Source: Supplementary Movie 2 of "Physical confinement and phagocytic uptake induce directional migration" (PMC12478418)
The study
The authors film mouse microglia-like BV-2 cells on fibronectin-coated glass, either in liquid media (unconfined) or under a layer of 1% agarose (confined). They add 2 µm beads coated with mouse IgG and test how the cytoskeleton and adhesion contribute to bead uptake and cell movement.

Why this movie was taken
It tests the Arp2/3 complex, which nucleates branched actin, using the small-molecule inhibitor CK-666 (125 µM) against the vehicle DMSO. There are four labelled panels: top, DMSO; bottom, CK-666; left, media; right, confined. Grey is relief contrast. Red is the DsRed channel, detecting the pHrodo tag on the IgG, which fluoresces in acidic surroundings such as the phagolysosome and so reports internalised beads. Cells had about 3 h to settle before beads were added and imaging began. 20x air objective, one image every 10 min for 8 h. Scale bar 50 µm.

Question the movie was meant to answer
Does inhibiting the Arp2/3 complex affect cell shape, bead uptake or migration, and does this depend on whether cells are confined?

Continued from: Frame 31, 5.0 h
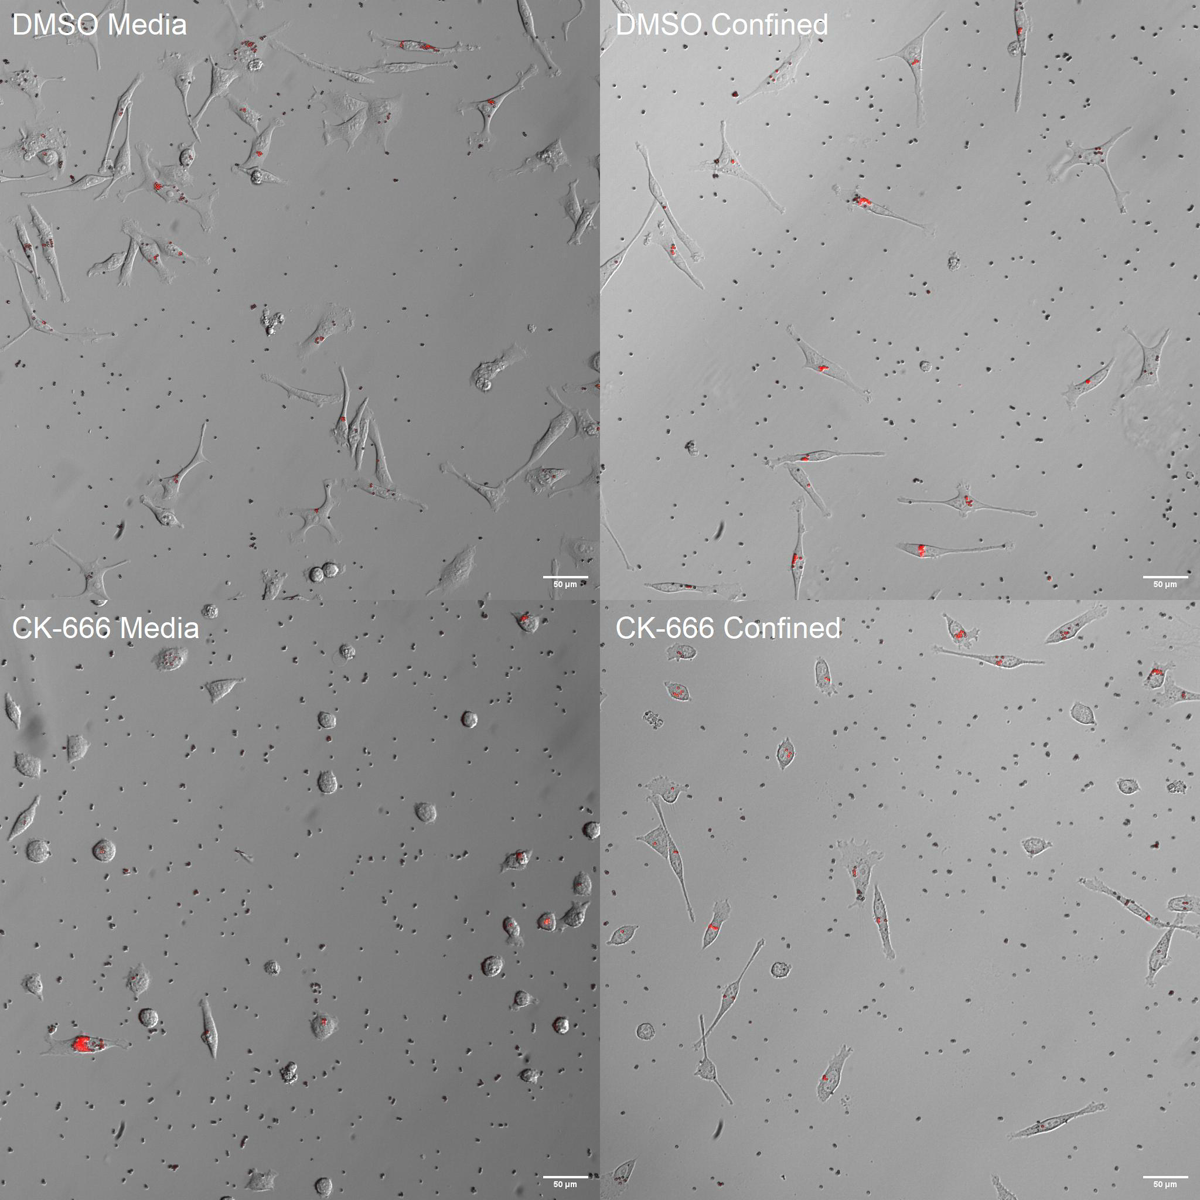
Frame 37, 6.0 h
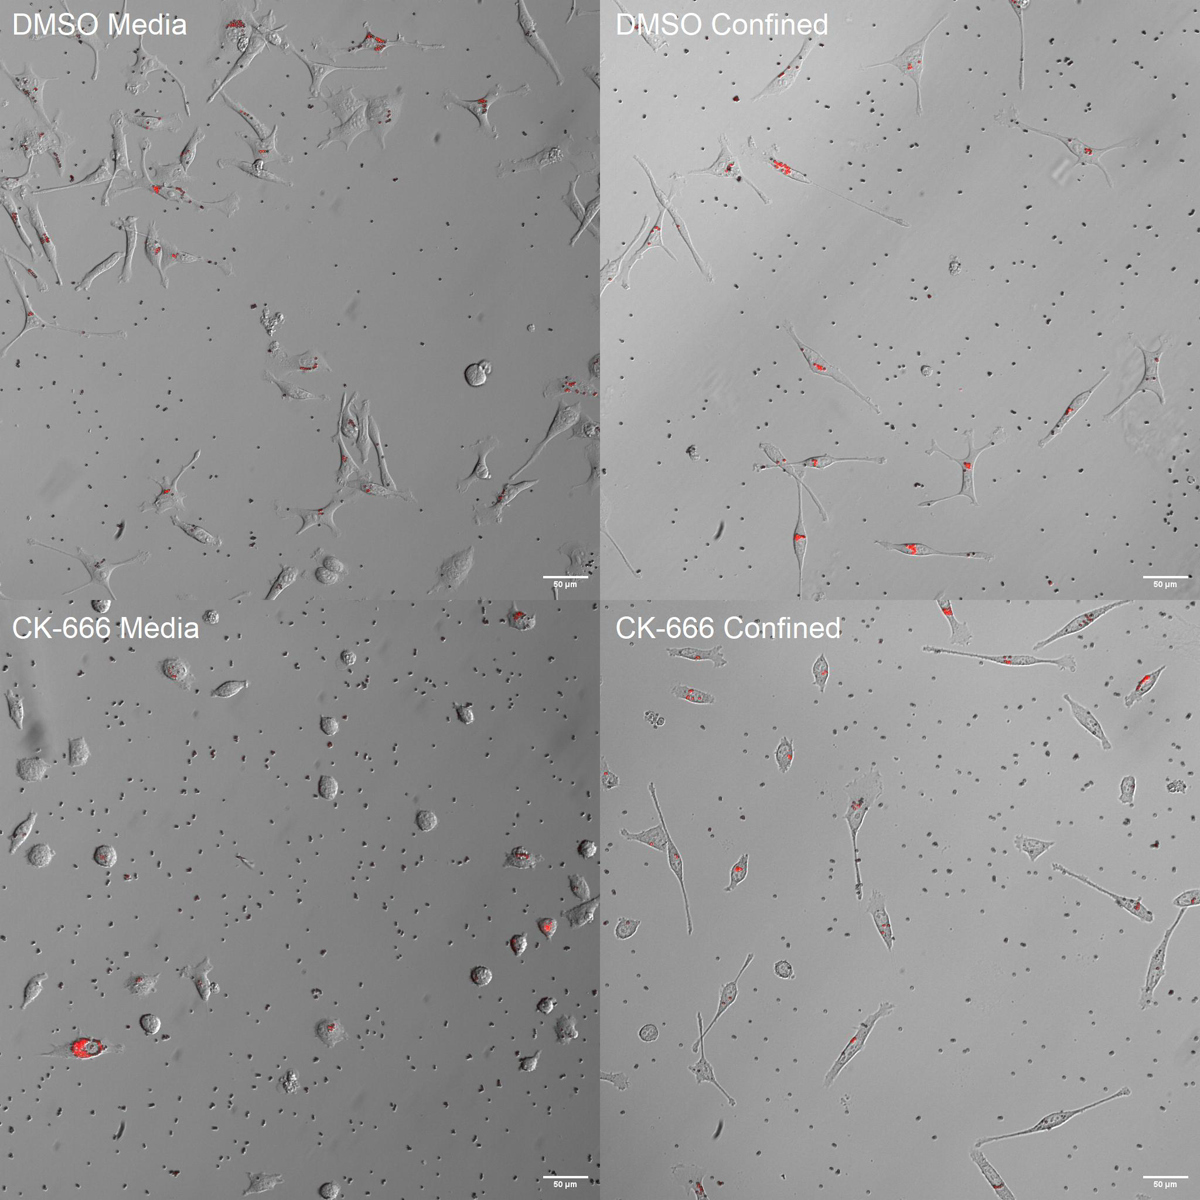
Confined CK-666 cells now sustain directed crawling. The cell with the broad, frilled front advanced roughly another 70 µm the same way, stretching a long, thin tail behind it. A stable front and slowly releasing rear make this more than a transient push, although residual Arp2/3 activity could still support that front. Several compact neighbours lengthened into spindles, but a few remain round, so confinement does not polarise every cell.

Confined DMSO cells travel in a similar way: a heavily loaded cell moved about 100 µm while its tail end lagged, drawing a tether longer than its body. Its adhesions there probably release slowly.

Unconfined CK-666 cells remain mostly round and nearly stationary, with puncta in only a minority. One spindle shortened into an irregular shape while shifting tens of micrometres, so polarity can arise without agarose but was not stable here.

In media, a DMSO pair is flattening again, consistent with re-adhesion after division, while another cell has rounded up, perhaps for mitosis.

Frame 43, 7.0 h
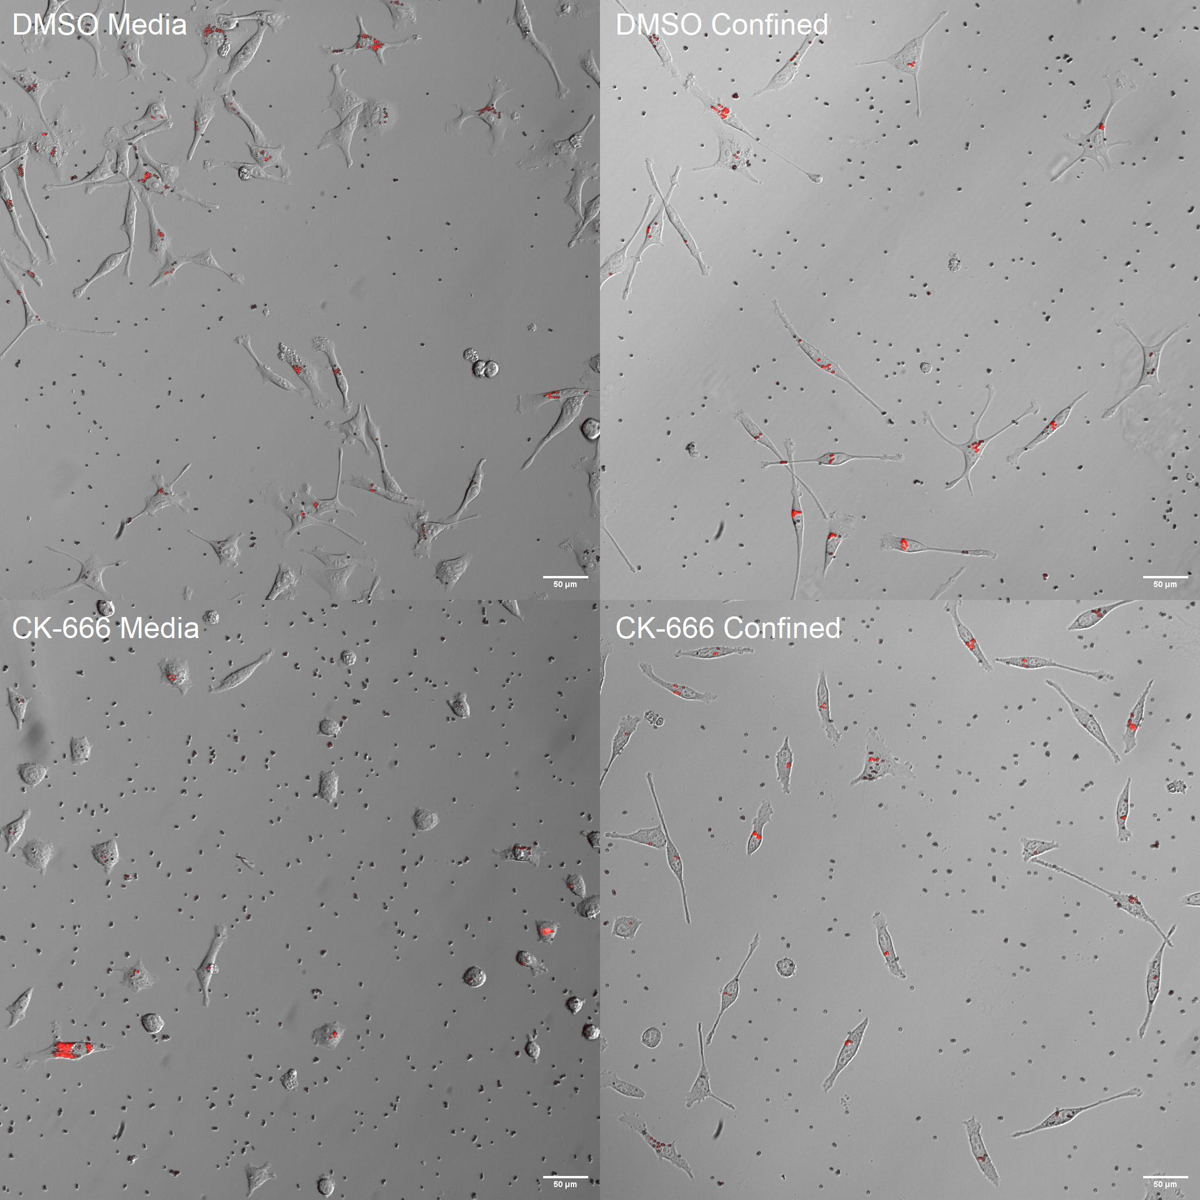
Unconfined CK-666 cells are slowly gaining adhesion and polarity, so their rounded state is not fixed. An irregular cell drew out into a bipolar shape roughly 90 µm long, a tapered neighbour about doubled its length, and several round cells became angular. Formin-built actin and contractility may allow this late spreading; weakening inhibition is another possibility. Most still travel little, and pHrodo-positive cells remain a minority.

Confined CK-666 cells complete the migration cycle. The broad-fronted cell advanced another 50 µm or so while its long tail shortened into the body, showing that the rear can detach and retract under the inhibitor. More compact neighbours have become spindles, although a few remain round.

The heavily loaded confined DMSO cell crawled steadily for about 95 µm with its tail end following, so cargo does not halt it.

In media, the flattening DMSO pair has spread thinly, supporting post-division re-adhesion. A rounded cell has resolved into small, touching spheres; division or fragmentation could explain this.

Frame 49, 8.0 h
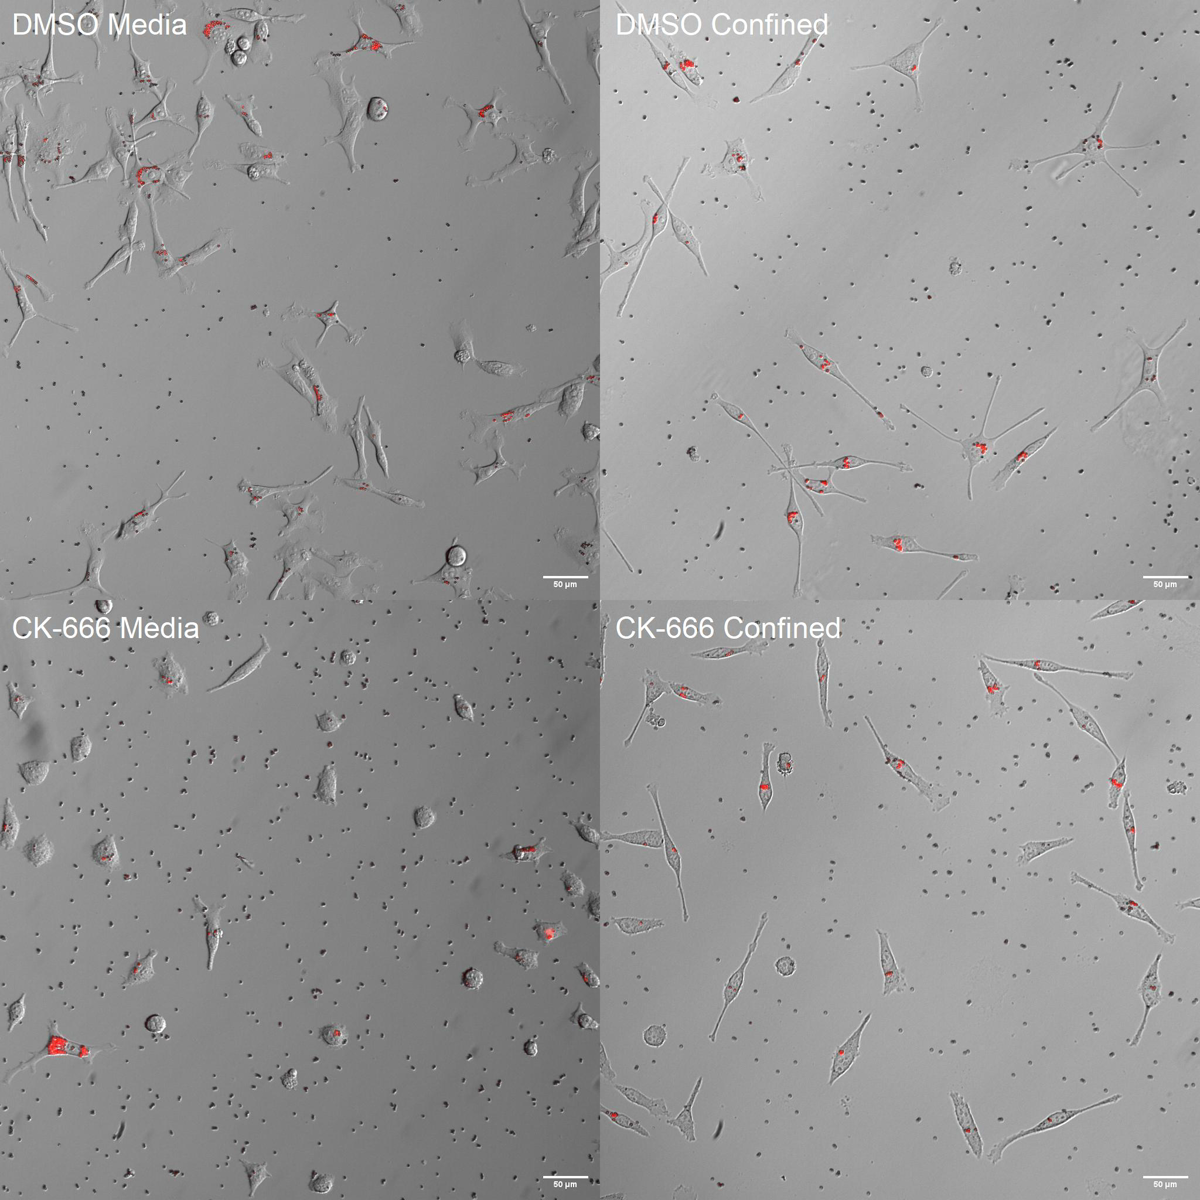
Confined CK-666 cells keep completing crawling cycles, so agarose supports sustained migration in some of them despite Arp2/3 inhibition. One loaded spindle advanced about 55 µm, a frilled cell redrew itself into a tailed spindle with a broad front, and another shortened a very long tail, while several long spindles stayed in place. Contractility and linear actin may drive this, but residual Arp2/3 activity remains possible. A few cells stay round, and one spindle collapsed within about 10 min into a lobed ball, perhaps through mitosis or death.

Uptake is still reduced by the inhibitor. In media about 13 of 34 CK-666 cells show pHrodo, and the strongest eater, now extending a long pointed process, alone holds about half the signal in its field. Most of its neighbours remain compact and nearly stationary. Under agarose most CK-666 cells contain signal, but its area per cell is less than half that in confined DMSO cells, nearly all of which are loaded.

In media, the touching DMSO spheres separated and at least one flattened, making division likelier than the fragmentation I considered at 7.0 h. Other spread DMSO cells have rounded into smooth spheres, probably for mitosis, one still carrying pHrodo cargo.

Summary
BV-2 cells crawl by coupling actin protrusion to fibronectin adhesion and contractility. Their Fcγ receptors normally trigger uptake of IgG beads, and pHrodo reports beads that have reached acidic compartments. At 0 h, many DMSO cells in media were already spread, whereas most unconfined CK-666 cells were round. Beads lay on the glass under agarose from the start, but settled in media over the first hours.

By 1–2 h, confined cells with or without CK-666 contained pHrodo puncta, while both media groups lagged. DMSO cells in media then loaded steadily; unconfined CK-666 signal stayed in a minority through 8 h, with about half of it in one cell. Confined CK-666 cells matched the total DMSO signal until about 3–4 h, then gained more slowly. They lengthened from 2 h, and by 4–6 h some were crawling with broad fronts and long tails; at 7 h one tail retracted. By 8 h most were spindles, with a few still round. Unconfined CK-666 cells gained only limited polarity late. DMSO cells in media kept remodelling, and several divided, one after vigorous blebbing. Linear actin and contractility probably support the confined cells, but neither was imaged.

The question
The movie answers this partly. Its clearest result is that the effect of CK-666 on shape depends on confinement: most unconfined cells stay compact, whereas confined cells become elongated (2.0–8.0 h). Migration follows a similar but weaker pattern: several confined CK-666 cells crawl tens of micrometres (4.0–8.0 h), though many stay in place, while most unconfined ones end only about 10 µm from where they were at 4.0 h. Uptake is low in media and starts readily under agarose, so full Arp2/3 activity is not strictly required, but by 8.0 h confined CK-666 cells hold less than half the pHrodo area per cell of confined DMSO cells. Confinement thus seems a partial rescue of uptake. In other work on BV-2 cells fed iC3b beads, confinement also partly restored uptake under CK-666, but CK-666 slowed cells in both settings [PMC12478391].

The early lag in media is shared by DMSO cells, so it reflects bead arrival at least as much as the drug. pHrodo area also depends on acidification, and one field per condition is shown. CK-666 spares branching by ArpC1B-containing complexes in vitro [PMC11316031], so residual Arp2/3 activity remains possible, as do drug delivery through agarose and off-target effects.

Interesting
First, confined DMSO cells often have three or more thin processes at 8.0 h, whereas confined CK-666 cells are mostly two-ended. Branched actin may start or stabilise extra processes while being less needed for a single axis. I am moderately sure of the difference but not the cause. Counting processes per cell after Arp2/3 subunit depletion would test it.

Second, the strongest eater in unconfined CK-666 was already unusually spread at 0.0 h, before it held any signal, though it rounded briefly near 1 h. Spreading may promote bead contact, or that cell may have escaped inhibition. One cell makes this weak. Correlating spread area with later uptake, and plating cells on adhesive micropatterns of set size, would separate these.

Third, isolated free beads in DMSO media peaked at about 155 near 4 h and fell to about 115 by 8.0 h, while in CK-666 media they rose throughout, from about 50 to 420. Under agarose they fell by about a quarter with or without CK-666. DMSO cells in media probably clear their surroundings, whereas bead shortage cannot explain the CK-666 media defect; stationary cells could still meet fewer beads each. Delivery also differed between the media fields from the start. Tracking beads and scoring uptake per contact would separate encounter from engulfment.

